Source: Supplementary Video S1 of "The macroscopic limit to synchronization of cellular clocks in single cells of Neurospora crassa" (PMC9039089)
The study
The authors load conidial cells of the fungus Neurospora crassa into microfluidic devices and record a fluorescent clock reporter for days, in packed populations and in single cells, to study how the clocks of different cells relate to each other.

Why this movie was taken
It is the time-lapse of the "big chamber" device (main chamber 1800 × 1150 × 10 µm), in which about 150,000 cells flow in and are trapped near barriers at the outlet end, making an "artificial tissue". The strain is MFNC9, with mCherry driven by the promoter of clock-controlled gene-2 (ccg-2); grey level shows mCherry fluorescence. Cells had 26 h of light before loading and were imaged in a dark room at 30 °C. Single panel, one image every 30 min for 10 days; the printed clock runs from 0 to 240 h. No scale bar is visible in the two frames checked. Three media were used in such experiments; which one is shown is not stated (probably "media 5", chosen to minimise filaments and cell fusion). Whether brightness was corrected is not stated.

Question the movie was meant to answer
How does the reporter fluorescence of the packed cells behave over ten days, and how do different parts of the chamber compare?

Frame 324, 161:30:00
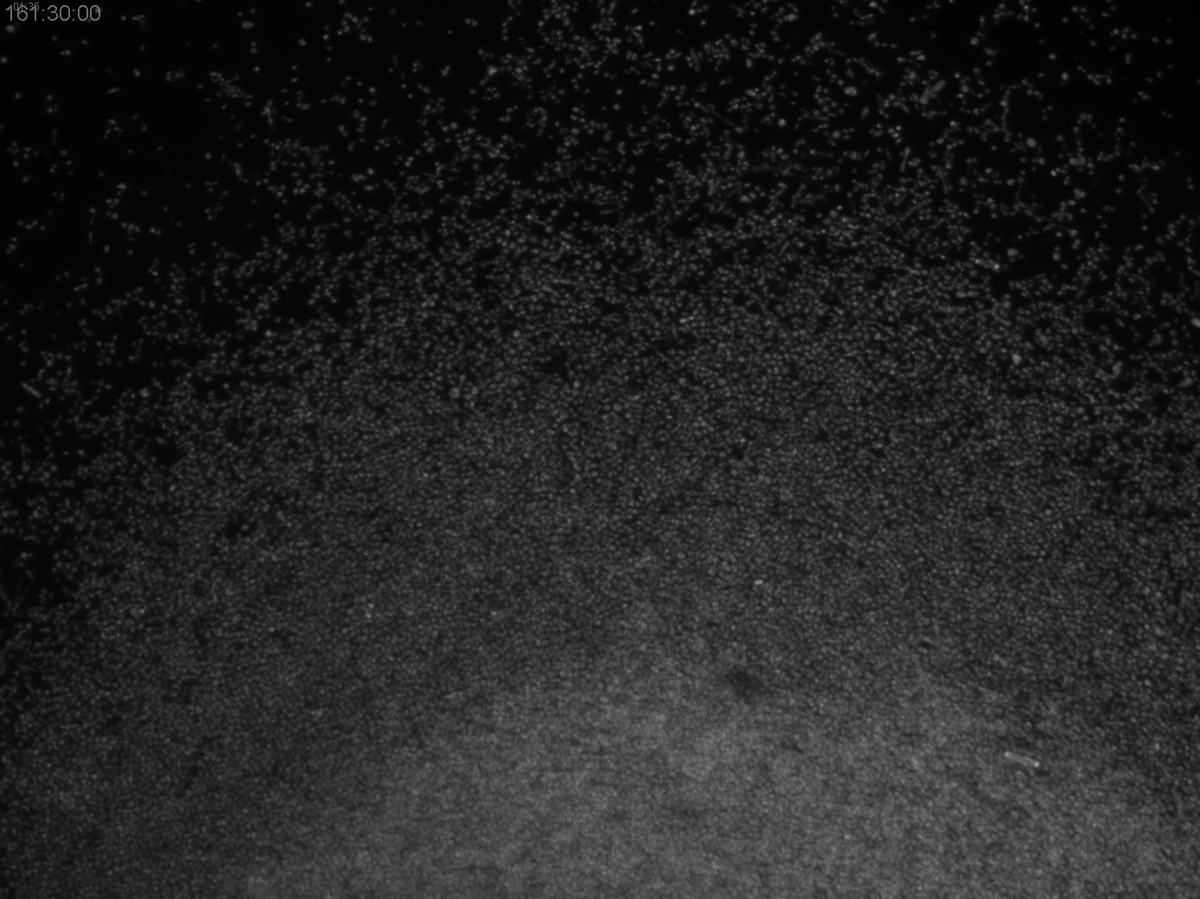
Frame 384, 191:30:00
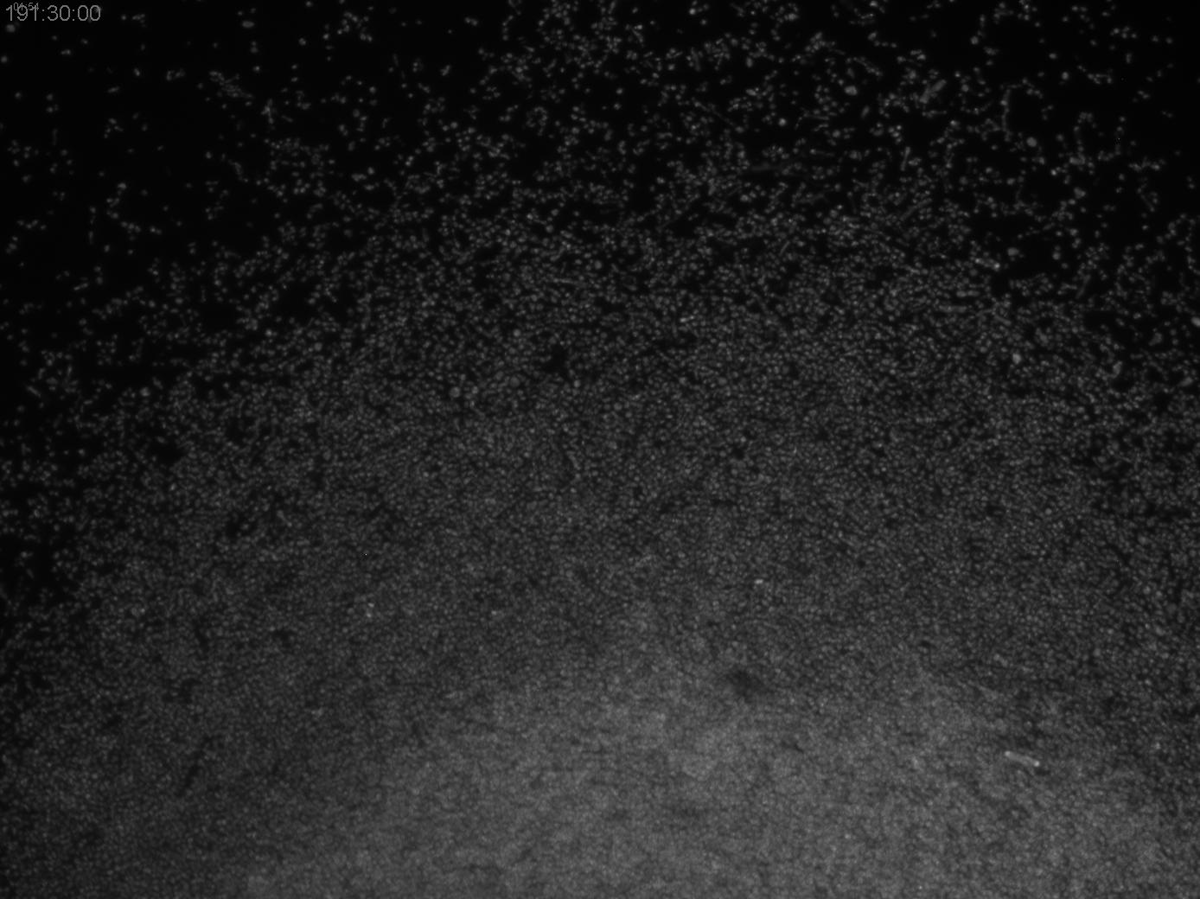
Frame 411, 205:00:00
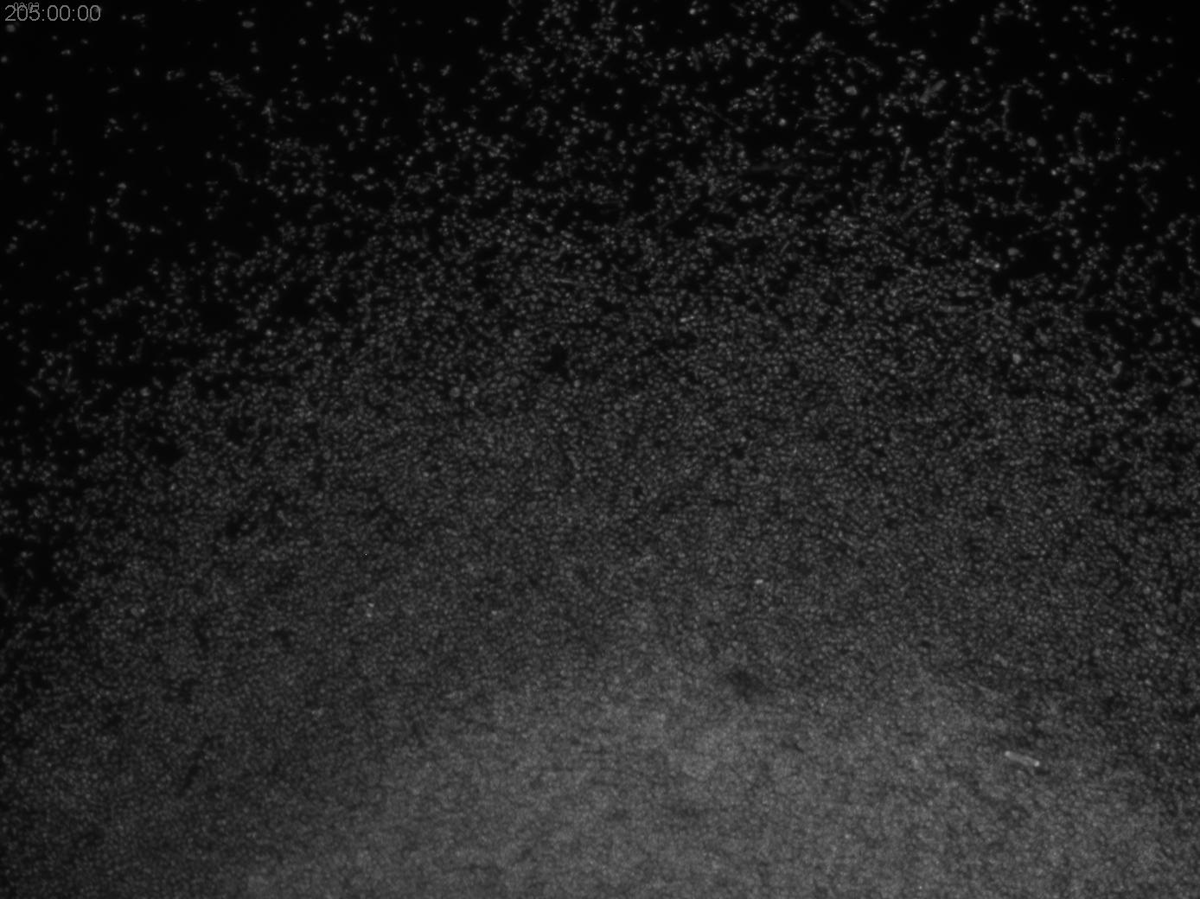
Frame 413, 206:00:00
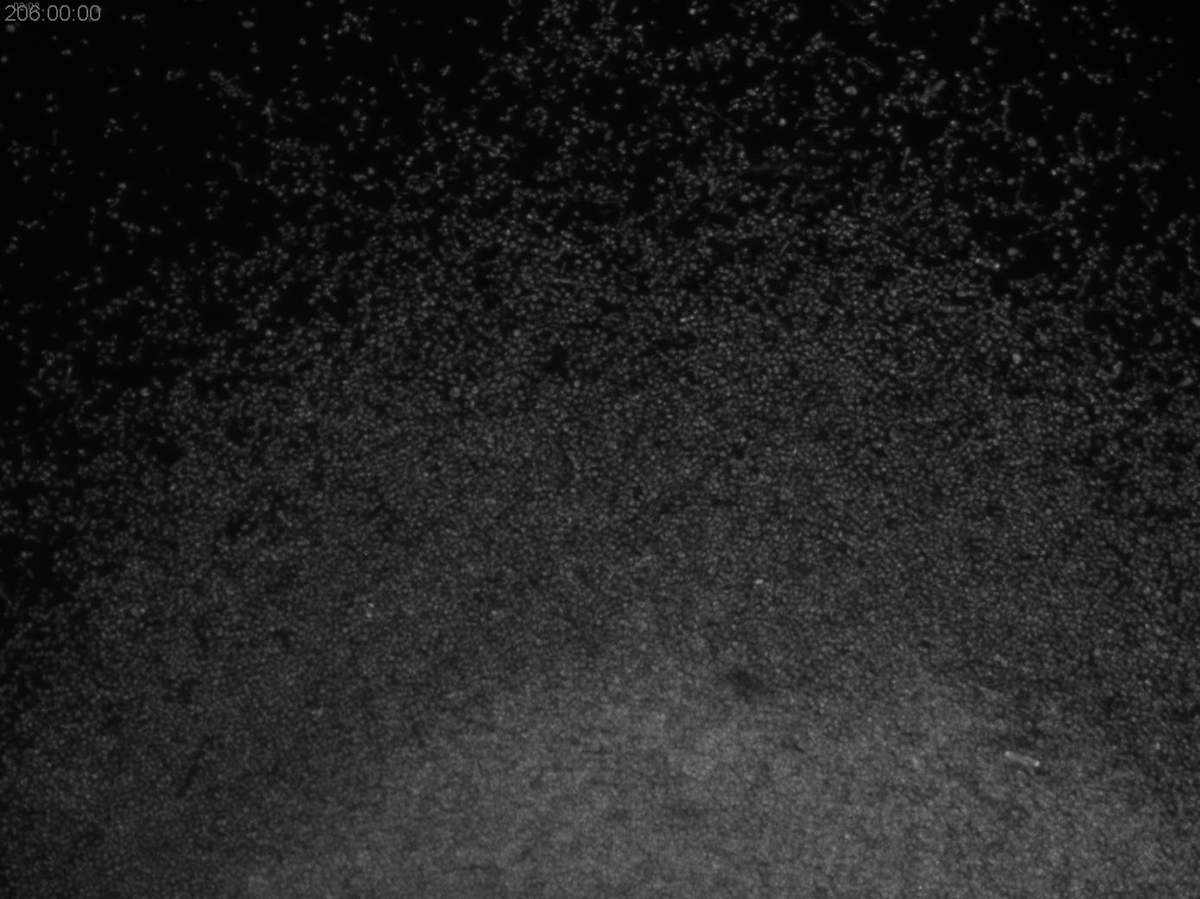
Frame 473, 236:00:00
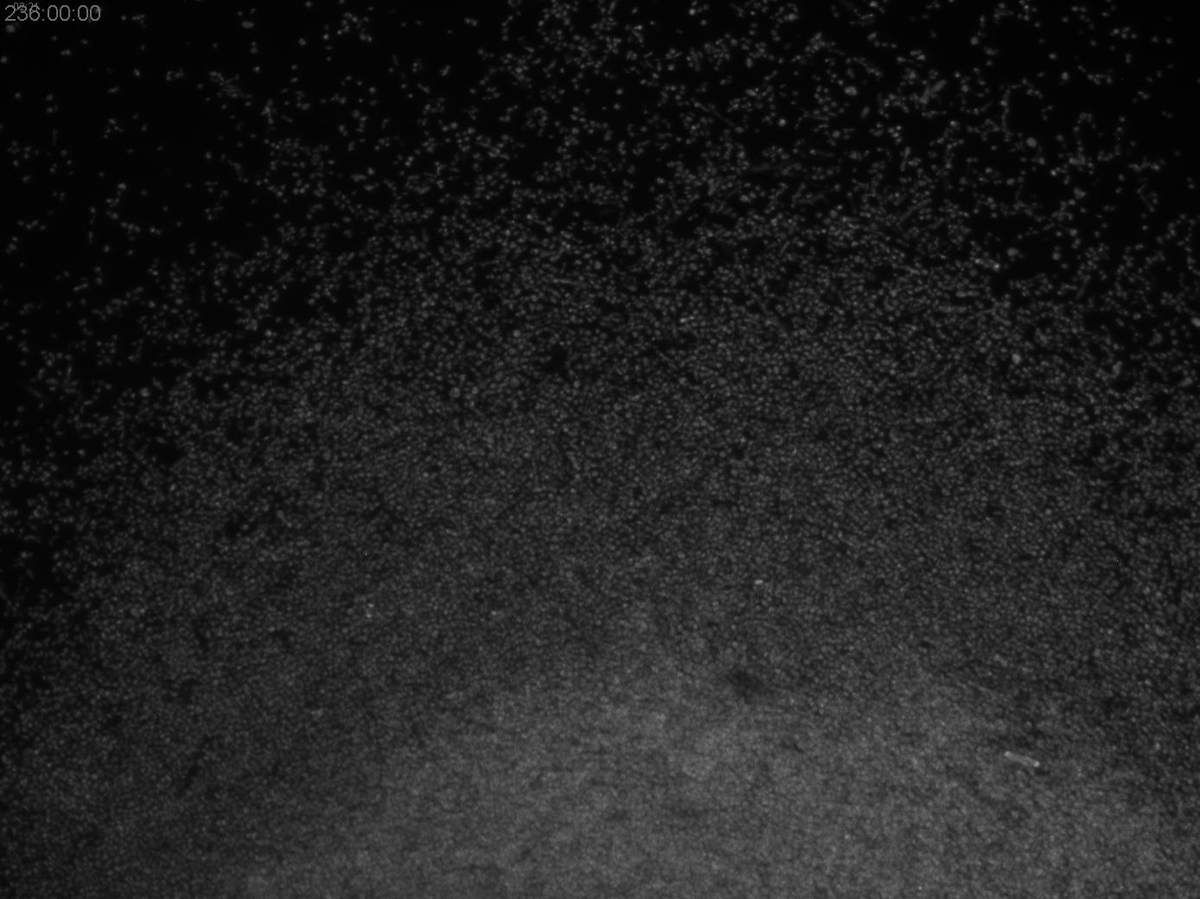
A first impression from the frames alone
Late-onset, cell-by-cell loss of mCherry while neighbours keep theirs. Seen (notes): nearly 200 of some 7,400 followed cells lose much of their signal in place, chiefly after about 150 h, on individual schedules. Neighbours share the light dose and medium, so bleaching or a lamp change does not explain it. Inference: membrane failure and leakage after a long delay, possibly as reserves run out or light damage accumulates. The delayed onset is the unusual part: a constant hazard would give losses from the first day.

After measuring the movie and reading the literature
Packed fungal cells go dark in delayed wave
In one packed chamber of resting fungal spores, 217 of 6,504 tracked cells lost much of their red reporter signal without recovering, each typically over about half a day, and 170 of them began between about 143 and 188 hours, whereas such losses were almost absent in the undisturbed areas that could be judged between about 36 and 130 hours.

Limits first: this is one chamber, with no viability dye, no exposure control and no second movie. Why the cells go dark, and whether this happens elsewhere, is untested.

The losses themselves are real. Of 6,504 conidia followed over the second half, 217 ended below 0.6 of their earlier brightness relative to neighbours; only 2 rose by the same factor. Traces stay level, bend, then fall, typically with a time constant of 11.5 h. Summed light around each cell drops at every distance to 20 px, so most have not just defocused, and neighbours gain no light, so contents were not passed on. Lost cells did move slightly more than others, but the 180 that stayed put show the same timing.

The delay was the claim most likely to fail. A naive count finds many early losses, but the reversed film finds comparable numbers in several windows: patches of cells shifting. In still areas and equal 48 h windows, two disjoint early windows (36-84 h and 84-132 h) gave 2 smooth losses among 8,955 tracked cells, and two late ones 107 among 12,082. Losses planted at the observed median speed were recovered equally well early and late, 99-103 of 120. Two gaps remain: the first day cannot be judged, and sudden early losses could hide among the abrupt drops I set aside, although the reversed film has at least as many of those.

Losses came as a pulse: 170 of 217 began at about 143-188 h, and 24 h counts fell from 33 to 4-6 while age and light dose kept rising. A limited vulnerable subset or a brief stress fits better than steady accumulation; this is inference. The pulse starts as surviving cells climb about 11% from a brightness trough, a coincidence in one chamber. Losses are commoner in dense areas even at matched contrast, which could be crowding or optical overlap.

Death or terminal decline is my best reading, 0.6. Half-day declines argue against sudden rupture and for leak or digestion; reporter shutdown in a living cell stays possible at 0.25.

The source says viability loss was 20% or less over ten days, with no timing in the parts I read; its averaged, detrended plots would hide this, and its supplementary panels could not be displayed. The nearest work measured conidial survival in water as a log-linear decline. What is left as new is the single-cell timing: a lag, then a pulse. A new case of a known kind, modest and unreplicated.

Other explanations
1) Reporter shutdown without death: 0.25. For: smooth decay, intact neighbours. Against: about sixfold spread in tau, though fit error and crowding widen that spread.
2) Cell drifts out of focus or sideways: 0.07. For: lost cells moved more than others (median excess 0.52 against 0.21 px; 90% 1.9 against 0.57 px), and no autofocus was used. Against: no halo; 180/217 stayed put with the same timing; 0 reversed losses late. Some of the other 37 may be this.
3) Fusion or transfer: 0.03. Neighbour contrast rises (max ratio 1.195 against 1.079), but intensity does not (1.027 against 1.023).
4) Bleaching or lamp: 0.02; neighbours hold their level.
5) Tracking error: 0.03 late; dominant before frame 214 in rearranging areas.
Trigger, within the death reading: a shared medium or physical stress near frames 270-300 hitting weak cells, about 0.3. For: pulse; survivors dip near frame 274 then rise about 11%; mild clustering (98 pairs within 30 px, chance 55-87). Against: no step in field mean. Pairs under 8 px are 8 against chance 1-7.5, so touching or doubly detected cells add a little.

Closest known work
Nearest: PMC4228622 (opened): Neurospora conidia starved in water, propidium iodide or plating; wild-type median 24 days, mortality about 0.028/day by log-linear fit over 9 days. Same: resting conidia die over days. Differs: population samples and no single-cell timing; left as new here is a lag followed by a pulse of reporter loss, timed cell by cell in one chamber.
PMC5082370 (opened): single conidia, same reporter, droplets; 80 +/- 2% viable at ten days. Differs: endpoint only.
PMC8594939 (opened): yeast under nutrient exhaustion; a subpopulation diverges and dies early. Differs: organism, markers, trigger.
PMC13639054 (opened): starved E. coli nearly all alive beyond 30 h; cites both exponential death and an initial phase with almost no death. Differs: bacterium.
PMC10732065 (abstract only): carbon-starved Neurospora fills with digestive vacuoles, a possible untested route to slow reporter loss.
PMC9039089: source (opened).

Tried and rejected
A check timed out with no output, and a check was a syntax error; both were redone. A simple drop threshold over all windows gave hundreds of early 'losses', often matched by the reversed movie: rearrangement. A crude step estimator gave a false late pile-up from ratios crossing zero, replaced by change-point fits. Neighbour contrast gain suggested transfer; rejected with intensity. The 'floor' in a check is really the fitted starting level and is not used. A wrong column failed in a check and was redone in a check.
Predictors: initial brightness and relative contrast show little trend. Losses are commoner in dense areas (59/1301 tightest fifth, 24/1301 loosest); within contrast thirds, dense against sparse was 48/1053 v 27/1093, 40/1089 v 34/1123, 42/1110 v 26/1036, so the trend persists but overlap in depth is not excluded. This could be crowding biology or measurement. Doomed cells hardly differ beforehand (0.989 v 1.000, p=0.004). Age and light dose cannot be separated. The first reader's 'nearly 200 of 7,400' agrees in scale with 217/6,504. In a check the planted test stopped for time after one window, and was completed with longer windows in a check. Searches: checks.

